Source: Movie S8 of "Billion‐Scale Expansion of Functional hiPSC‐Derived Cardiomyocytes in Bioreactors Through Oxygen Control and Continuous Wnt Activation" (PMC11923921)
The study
The authors differentiate human induced pluripotent stem cells into cardiomyocytes (hiPSC-CM), grow them as 3D aggregates in stirred-tank bioreactors with the Wnt activator CHIR99021 under different oxygen settings, and examine the cells before and after a further two-week culture without CHIR99021 in ordinary air incubators.

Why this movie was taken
It is part of the functional tests. It is an optical mapping recording of a 3D sample from the group cultured for the extra two weeks (hiPSC-CM_Mat), loaded with the calcium dye Fura-2 AM and lit at 380 nm. The camera has 128 x 128 pixels. Green is the display colour of the mapping signal; the colour scale, any normalisation, and whether brighter means more calcium are not stated (raw Fura-2 emission at 380 nm falls as calcium rises). Single panel. Acquisitions lasted 5 s, but the frame interval, playback speed and scale of this file are not given, nor whether the sample was electrically stimulated.

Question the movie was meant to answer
How does the calcium signal in the sample behave over time and across space?

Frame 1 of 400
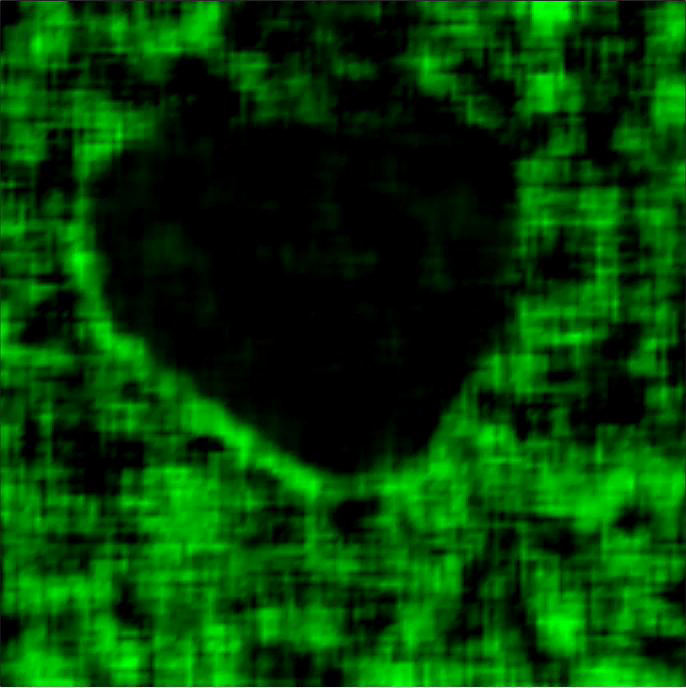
The sample is a 3D aggregate of human stem cell-derived cardiomyocytes kept for two further weeks without CHIR99021. In cardiomyocytes generally, each action potential opens L-type calcium channels, and the calcium that enters triggers ryanodine receptors to release much more from the sarcoplasmic reticulum. Troponin binds it and the myofilaments contract; SERCA and the sodium-calcium exchanger then clear it so the cell relaxes. Gap junctions pass the excitation from cell to cell, so a well-coupled aggregate should raise its calcium almost together or as a travelling wave. Fura-2 in the cytosol reports this cycle, and the recording tests whether it repeats, how fast it rises and decays, and whether all regions take part.

At the start, the compact, smooth-edged dark domain is probably the aggregate, its cells sharing a uniformly low mapped signal with only faint patches inside. That uniformity would fit cells all in one phase of the cycle, probably diastolic rest, but the unstated polarity leaves this unproven. The patchy signal outside is probably cell-free background noise amplified by per-pixel scaling, and the brighter rim may come from edge motion or scattered light. The reverse reading, tissue around a cavity, is less likely; coordinated change inside the dark domain would settle it.

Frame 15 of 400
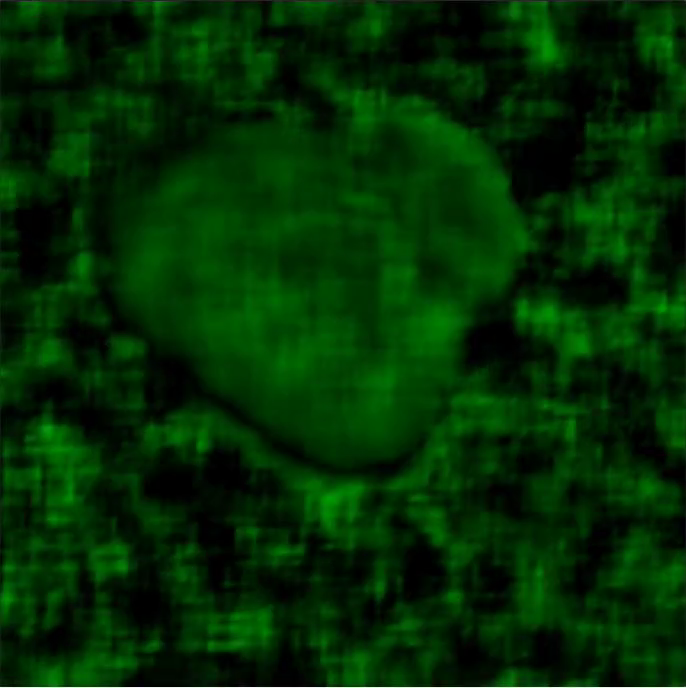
The cardiomyocytes change their calcium together, as expected of a coupled aggregate firing as one unit. The aggregate stays dark through about frame 8, begins to lift faintly by frame 10 and is clearly brighter throughout by frame 15. This coordinated change supports reading the dark domain as tissue rather than a cavity. If the display is inverted so that brighter means more calcium, this is the upstroke, with sarcoplasmic reticulum release outrunning clearance; with raw 380 nm polarity it would instead be calcium falling.

No sharp wavefront crosses the tissue. The right flank and lower tissue lead by about a frame and the interior of the upper right lobe trails. This could be a short conduction delay or uneven dye and scaling, and because neighbouring frames look blended, so small a lag is barely resolved. Along the lower left edge, the bright rim fades as a dark band appears between it and the tissue. The edge is probably shifting as the cells contract, so that border signal should not be read as calcium.

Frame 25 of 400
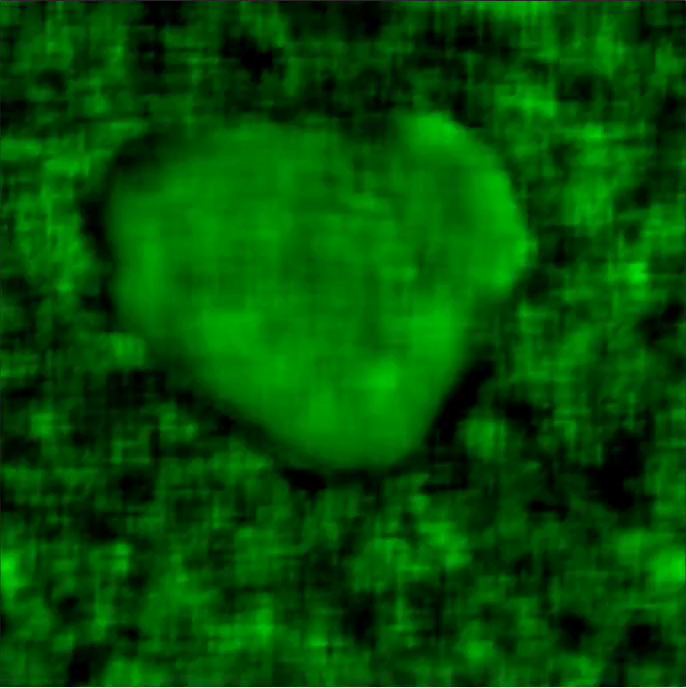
The cardiomyocytes carry the same calcium change further, still as one coupled unit. The whole aggregate brightens most steeply to about frame 17, then at less than half that rate to frame 25. If brighter means more calcium, this fits sarcoplasmic reticulum release waning while SERCA and sodium-calcium exchange begin to catch up; with raw polarity, it would be calcium clearance slowing. The surroundings dim and then recover while the tissue keeps rising, so a field-wide light change cannot explain most of the tissue signal, though it may add to the rise near frame 25.

The outer margin of the upper right lobe is among the brightest parts, but the lobe's interior remains slightly dimmer than the lower and upper left tissue, so the bright margin may reflect edge motion and not the cells' calcium. Bright patches low in the aggregate gain signal in place rather than travelling, suggesting local differences in amplitude, dye or scaling. The upper edge becomes more indented beside the lobe and the right-hand notch fills in, probably contraction changing the outline.

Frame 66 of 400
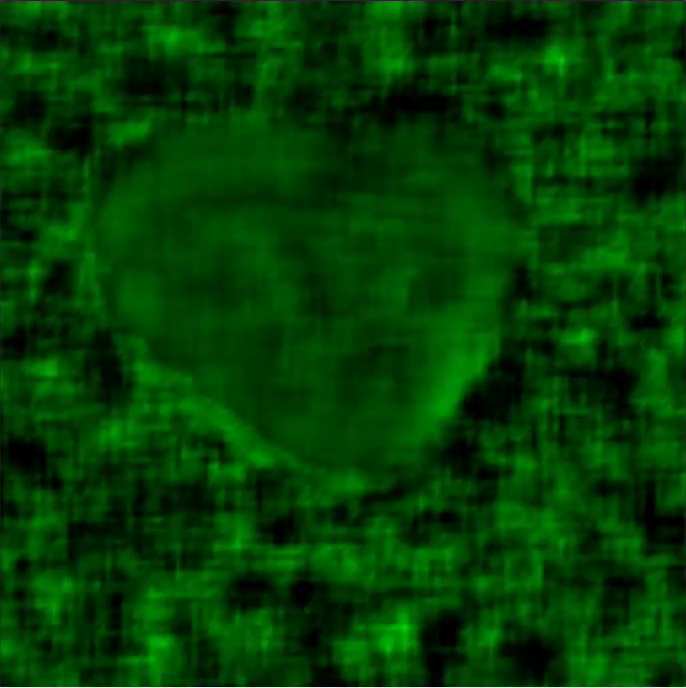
The coupled cardiomyocytes hold their calcium at one extreme and then return together toward the starting level. The aggregate brightens to about frame 31, dips slightly by frame 38 as the surroundings go dark, and is brightest around frames 45-49 as they brighten again. This double hump is therefore probably shared light or scaling and not two calcium releases. The tissue stays bright when the surroundings are nearly black, so the plateau itself belongs mainly to the cells. It eases by frame 52 and falls steadily through frames 59 and 66, to roughly 40% of its highest level.

The waveform modestly favours the inverted display. Cardiac calcium usually rises fast and decays more slowly, and here the steepest brightening was about 1.6 times faster than the steepest dimming. On that reading, SERCA and the sodium-calcium exchanger are now outpacing release. Raw 380 nm polarity remains possible.

The interior dims nearly together, with no clear wavefront. The lower right margin stays brighter and the lower left rim reappears, perhaps from local delay but probably partly from edge motion as the outline fills out.

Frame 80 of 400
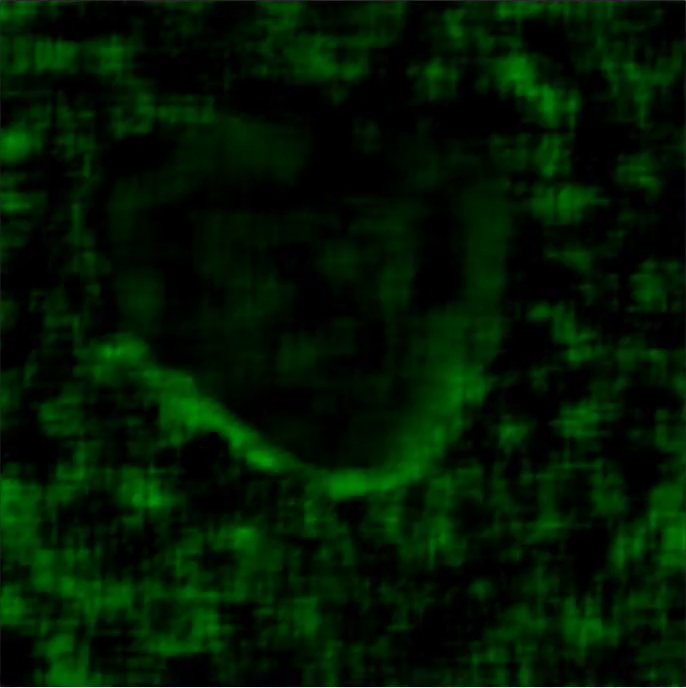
The cardiomyocytes nearly complete their return toward the starting calcium level together. The interior dims steadily through about frame 75, then more slowly into frames 78-80, leaving faint islands and a dim band along the right flank at less than a tenth of the peak signal. No wavefront crosses the tissue, consistent with good coupling. The surroundings darken too, so part of the loss may be shared illumination or scaling.

The slowing tail adds to the case for an inverted display. The steep brightening took roughly 8 frames, whereas dimming runs from about frame 52 to 80. A quick rise with a slower decay would be release followed by SERCA and sodium-calcium exchange clearing calcium ever more slowly as it falls, but polarity remains unproven.

The lower rim now stands out as a continuous arc, much as at the start, while the adjoining interior darkens. The edge is probably moving back as the cells relax; calcium persisting in marginal cells is less likely.

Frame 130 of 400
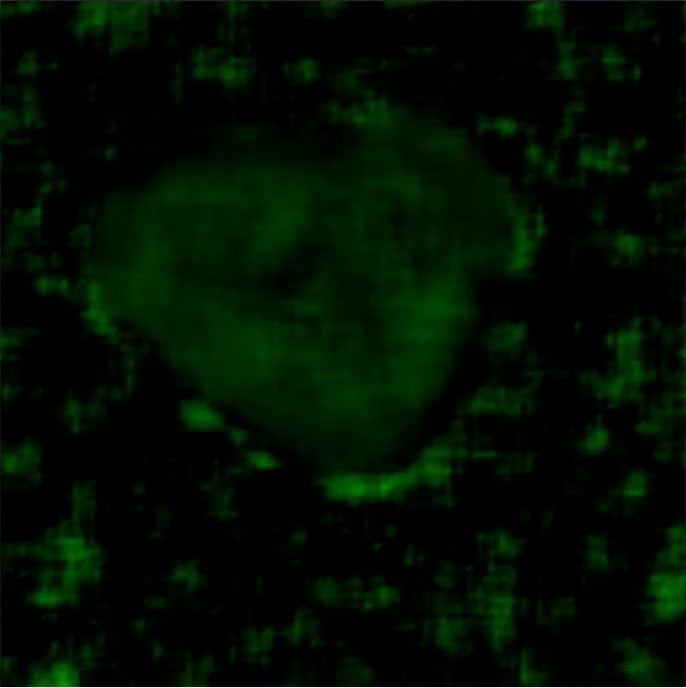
The cardiomyocytes finish recovering, rest together, then begin a second calcium cycle. Faint interior islands persist at frame 88 and are essentially gone by frame 97. The aggregate then stays uniformly dark through frame 122 and lights up throughout by frame 130. The two onsets, near frames 10 and 128, lie about 118 frames apart; whether a pacemaker-like population or external stimulation sets this is unknown.

A slow decay, flat pause and abrupt rise fit diastole followed by sarcoplasmic reticulum release, strengthening the inverted-display reading. Raw polarity would require calcium to stay high and then drop suddenly, which is less likely.

The upper right lobe is again dimmer early in the rise, but so is the centre, and both trail the lower tissue and right flank by only about a frame. The similarity to the first onset points to a small reproducible delay or a fixed dye difference. The lower rim separates from the tissue and the right-hand notch returns, probably renewed contraction. The surroundings darken meanwhile, arguing against a field-wide light increase.

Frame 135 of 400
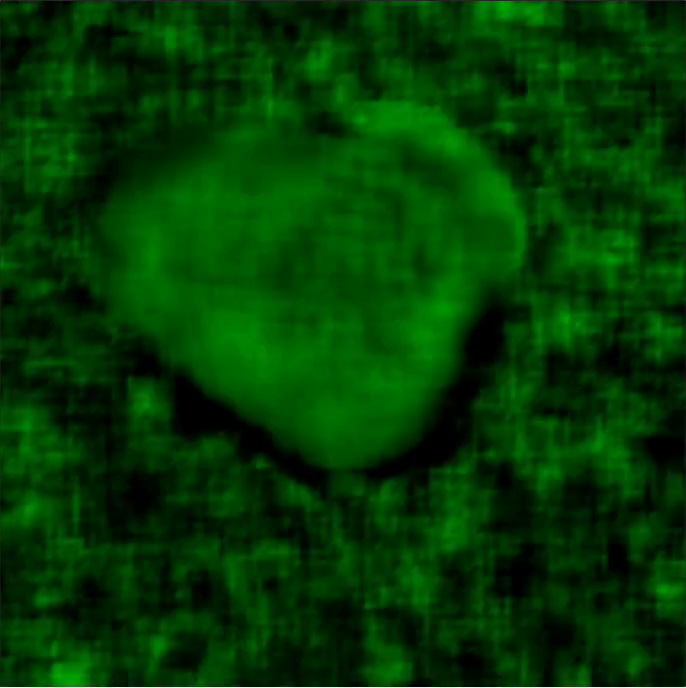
The cardiomyocytes drive the second beat through its steep phase together. The whole aggregate brightens with every frame and no front crosses it; on the favoured inverted display, sarcoplasmic reticulum release is outrunning SERCA and sodium-calcium exchange. The centre and the upper right lobe's interior stay slightly dimmer than the lower tissue and right flank, as in the first beat. The pattern is therefore reproducible, though a short delay and uneven scaling remain inseparable.

Contraction probably follows the calcium rise. The bright lower rim vanishes and a dark crescent widens along both lower flanks, while the lobe's outer margin becomes a bright band. Opposite changes on opposite sides suggest that the shortening aggregate shifts or deforms. On an inverted display the dark crescent would be dye-loaded tissue moving into the lower flanks, away from the lobe; raw polarity would give the opposite direction. Either way, the lobe's bright margin is poor evidence of calcium, and its interior is safer.

The surroundings also brighten from about frame 132, after the tissue, so shared light, scatter or scaling may inflate the later rise, though not its onset.

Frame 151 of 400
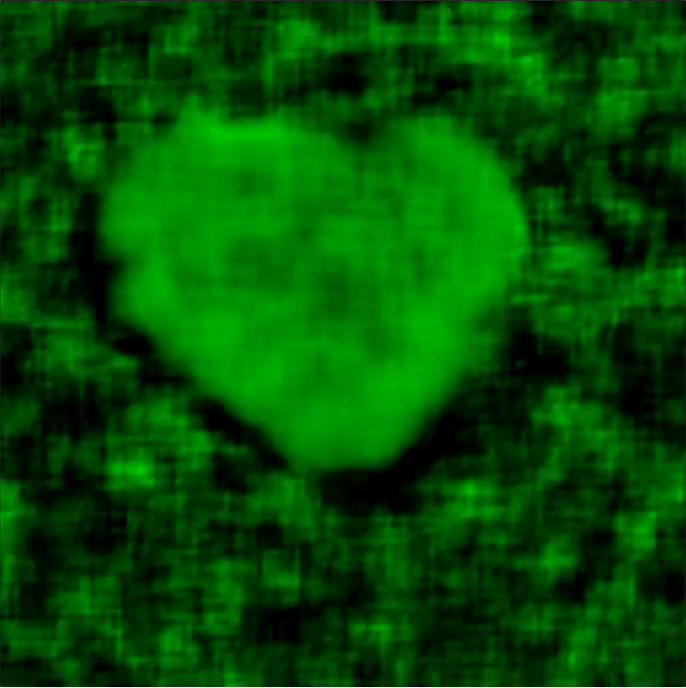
The cardiomyocytes take the second beat from its steep phase into a slower approach to the peak, again as one unit. The aggregate gains most between frames 135 and 138, then climbs only gradually to frame 151. On the favoured inverted display, sarcoplasmic reticulum release is waning and SERCA and sodium-calcium exchange are starting to balance it. The surroundings dim sharply from frame 143 to 148 while the tissue stays bright, so shared light, my concern at frame 135, cannot explain the sustained signal. The upper right lobe is now as bright as the rest. The dimmer central patches stay put, suggesting fixed differences in dye, thickness or scaling.

The shape keeps changing after the fastest rise. From about frame 143 the upper edge indents, the right-hand notch fills and the bright band on the lobe fades while the upper left margin brightens. The same deformation appeared in the first beat, so it is probably repeatable, uneven shortening, with force developing after calcium rises.

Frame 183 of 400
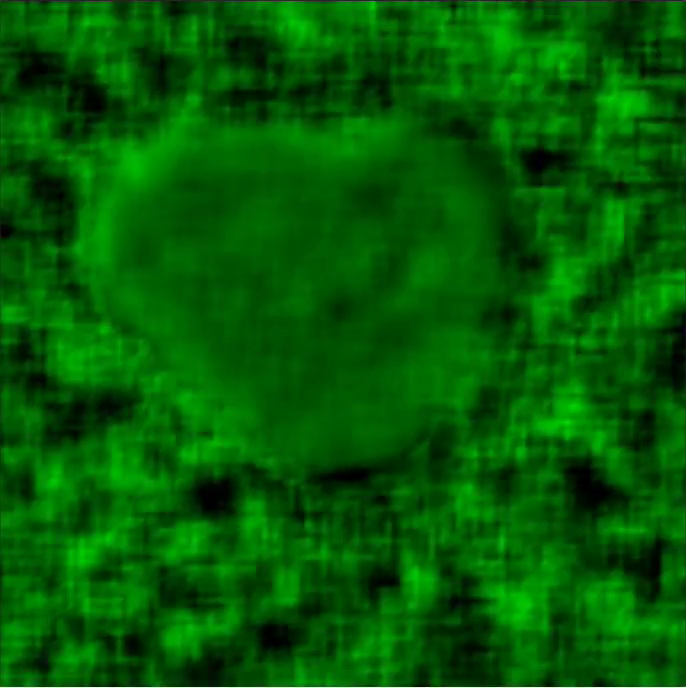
The cardiomyocytes hold the second beat's calcium near its peak, then clear it together. The aggregate brightens modestly to about frames 162-167, eases by frame 172 and falls steeply through frames 178 and 183. On the favoured inverted display, a long plateau means release and calcium entry roughly balance removal until SERCA and sodium-calcium exchange win, perhaps as the action potential repolarises. Peak and early decline come about 120 frames after those of the first beat, so the time from onset to the start of the fall repeats as well as the onset.

The surroundings stay bright, even brightening by frame 183, while the tissue dims. This weakens my frame 80 concern that shared illumination contributes much to the decay.

The interior dims without a clear front. The lower right margin again stays brighter, so its lag is reproducible, though it may be optical. The lower flanks fill out as a dark band opens beside the upper right lobe and the upper left rim brightens. On an inverted display this would be the relaxing aggregate shifting back toward the lobe; raw polarity would reverse the direction.

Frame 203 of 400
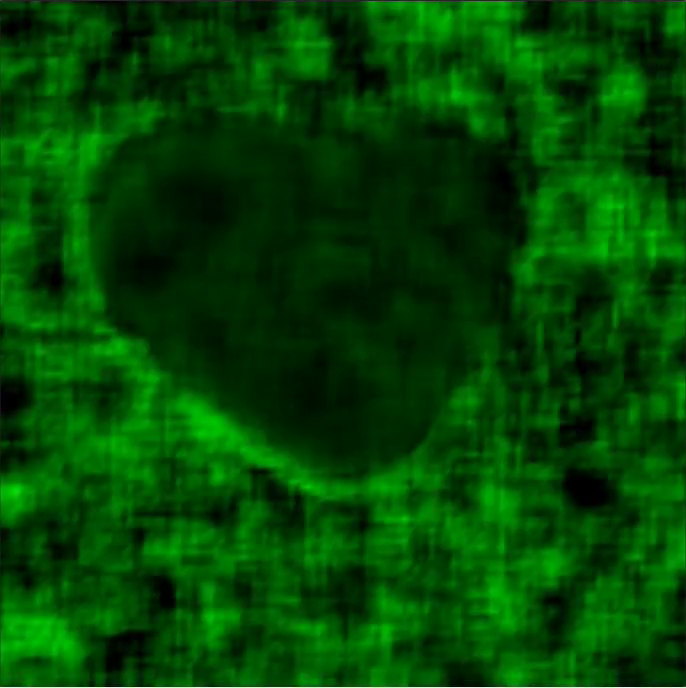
The cardiomyocytes clear most of the second beat's calcium together. The interior dims quickly to about frame 193, pauses to about frame 201, then dims again, leaving a faint signal across the aggregate at frame 203, about a fifth of the peak. On the favoured inverted display, SERCA and the sodium-calcium exchanger probably slow as cytosolic calcium falls, leaving a tail before diastole.

The pause should not be read as a halt in clearance. The surroundings darken sharply around frames 190-193 and recover by frame 200, so shared light or scaling probably steepened the fall and then masked it. The first beat had already lost more than nine tenths of its signal 120 frames earlier, so the tail is longer this time; whether the cells or the shared fluctuation cause that is unclear.

No clearance front appears. The left interior and lower tip become darkest first, so slightly earlier recovery there is possible, as are fixed differences in dye or amplitude. The lower right margin loses most of its excess signal. The lower left rim returns and the dark band beside the upper right lobe narrows after frame 193, probably as the aggregate relaxes toward its resting outline.

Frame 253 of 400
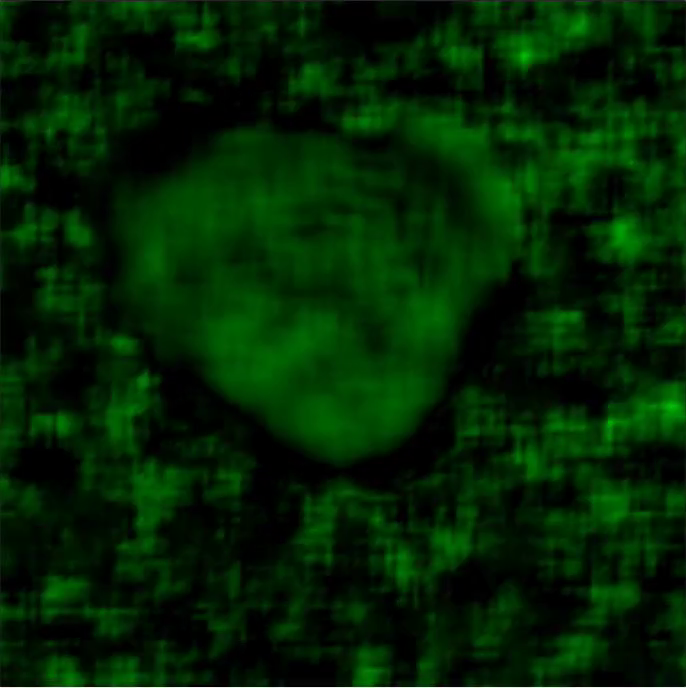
The cardiomyocytes finish clearing the second beat's calcium, rest together, and fire a third beat. Dimming pauses once more around frames 208-214, when the surroundings brighten, so that step is probably shared light. The last faint islands fade by about frame 220 and the whole aggregate stays dark through frame 244, then is bright throughout by frame 253. This third onset again comes about 119 frames after the last, so the rhythm is regular, whether set by pacemaker-like cells or by stimulation.

The surroundings go nearly black at frame 228 and very bright at frame 245 while the tissue stays dark, then dim as it lights up, so the rest and the new rise belong to the cells. The display floor could still hide small diastolic calcium changes. Very faint patches right of centre at frame 245 are too weak to call an initiation site, although the lower tissue and right flank lead the rise again.

The upper right lobe's interior now lags clearly, by three to four frames, more than in either earlier beat. The bright lower rim vanishes and a dark band opens along the lower flanks and much of the margin, probably the third contraction.

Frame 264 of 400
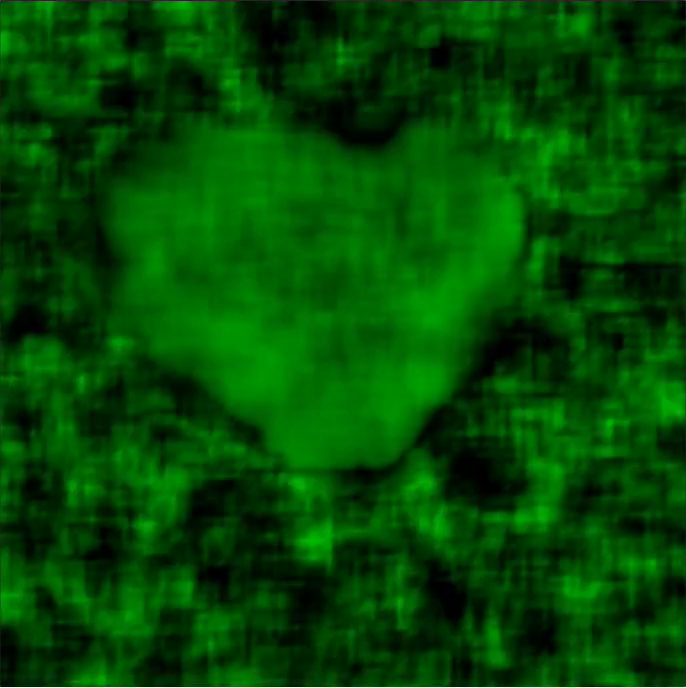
The cardiomyocytes carry the third beat through its rise and begin to slow toward the peak, again as one coupled unit. The aggregate brightens throughout to about frame 260, then gains less through 264. On the favoured inverted display, sarcoplasmic reticulum release is waning as SERCA and the sodium-calcium exchanger catch up. The surroundings also brighten from about frame 257, so shared light or scaling may inflate this part of the rise, though not its onset. This rise is slower than the second beat's, taking about half as long again to reach half its level.

The upper right lobe's dim inner band fills by about frame 263, when the lobe matches the centre though not the brighter lower tissue, without a visible front. Conduction delay there still cannot be separated from fixed differences in dye, scaling or edge motion.

The upper edge indents, the right-hand notch fills and the lower left flank moves outward after the fastest rise. A similar sequence came roughly 120 and 240 frames earlier, so each calcium cycle is probably followed by the same uneven contraction, which suggests stable excitation-contraction coupling across beats.

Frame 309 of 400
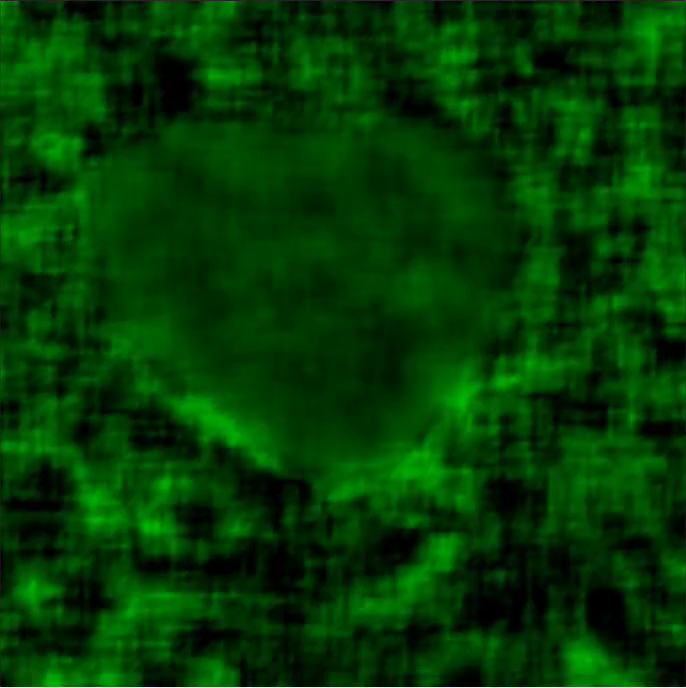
The cardiomyocytes hold the third beat's calcium near its peak, then clear most of it together. The aggregate brightens slowly to about frame 287, then falls fastest between frames 290 and 296 and more slowly to frame 309, when about a third of the peak signal remains. The peak falls about 240 and 120 frames after those of the first two beats. On the favoured inverted display, SERCA and the sodium-calcium exchanger again overtake release and entry after a long plateau. The surroundings are nearly black at frame 279 and bright at 287, so the plateau belongs to the tissue. They also drop abruptly between 288 and 297, so the sharp peak and the steepest dimming are probably exaggerated by shared light.

The upper indentation persists through frame 279, shallows by 287-290 and is almost gone by 294-298 as the flanks fill out, which is probably relaxation, though background contrast also alters that edge. Because the contracted shape accompanies the plateau, and a single wavelength cannot correct for motion or thickness, contraction may prolong the apparent transient.

No clearance front appears. The bright lower right margin merges with signal outside the tissue, making edge motion likelier than late calcium clearance there.

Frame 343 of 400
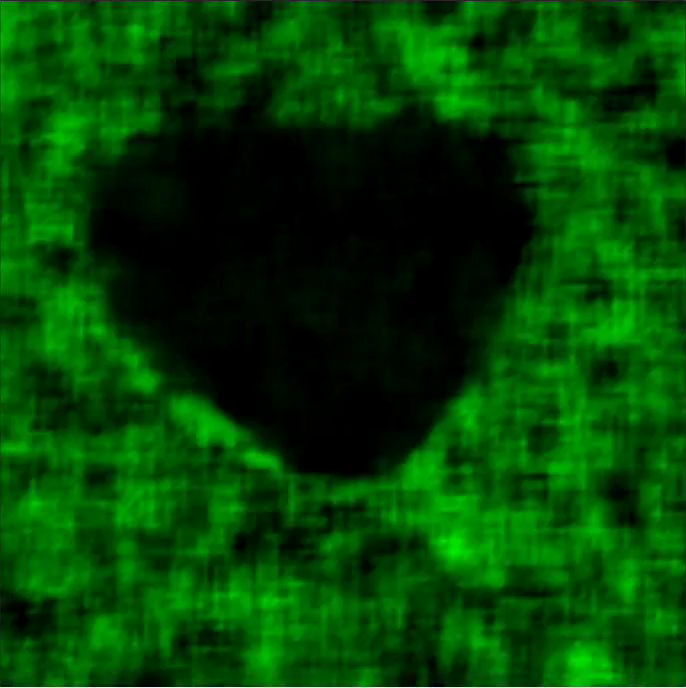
The cardiomyocytes finish clearing the third beat's calcium together and settle into diastole. On the favoured inverted display, SERCA and the sodium-calcium exchanger work ever more slowly as cytosolic calcium falls. The interior is almost level around frames 311-316, dims again to about frame 326, then fades gradually and is almost uniformly dark by 343. The surroundings brighten sharply at frame 315, so the brief halt is probably shared light and not renewed release. The second beat reached this stage about 115-120 frames earlier, but the first cleared faster, so recovery is less uniform than onset.

The lower tissue darkens first again, but faint signal lingers in the upper left to frame 337 and barely to 343. This weakens my frame 203 suggestion that the left side recovers early. Local differences in clearance, dye or scaling remain possible.

A shallow cleft beside the upper right lobe is visible from about frame 315 to 337, after most calcium has fallen, so the outline there does not simply follow calcium; the brighter surroundings may also make the edge easier to see.

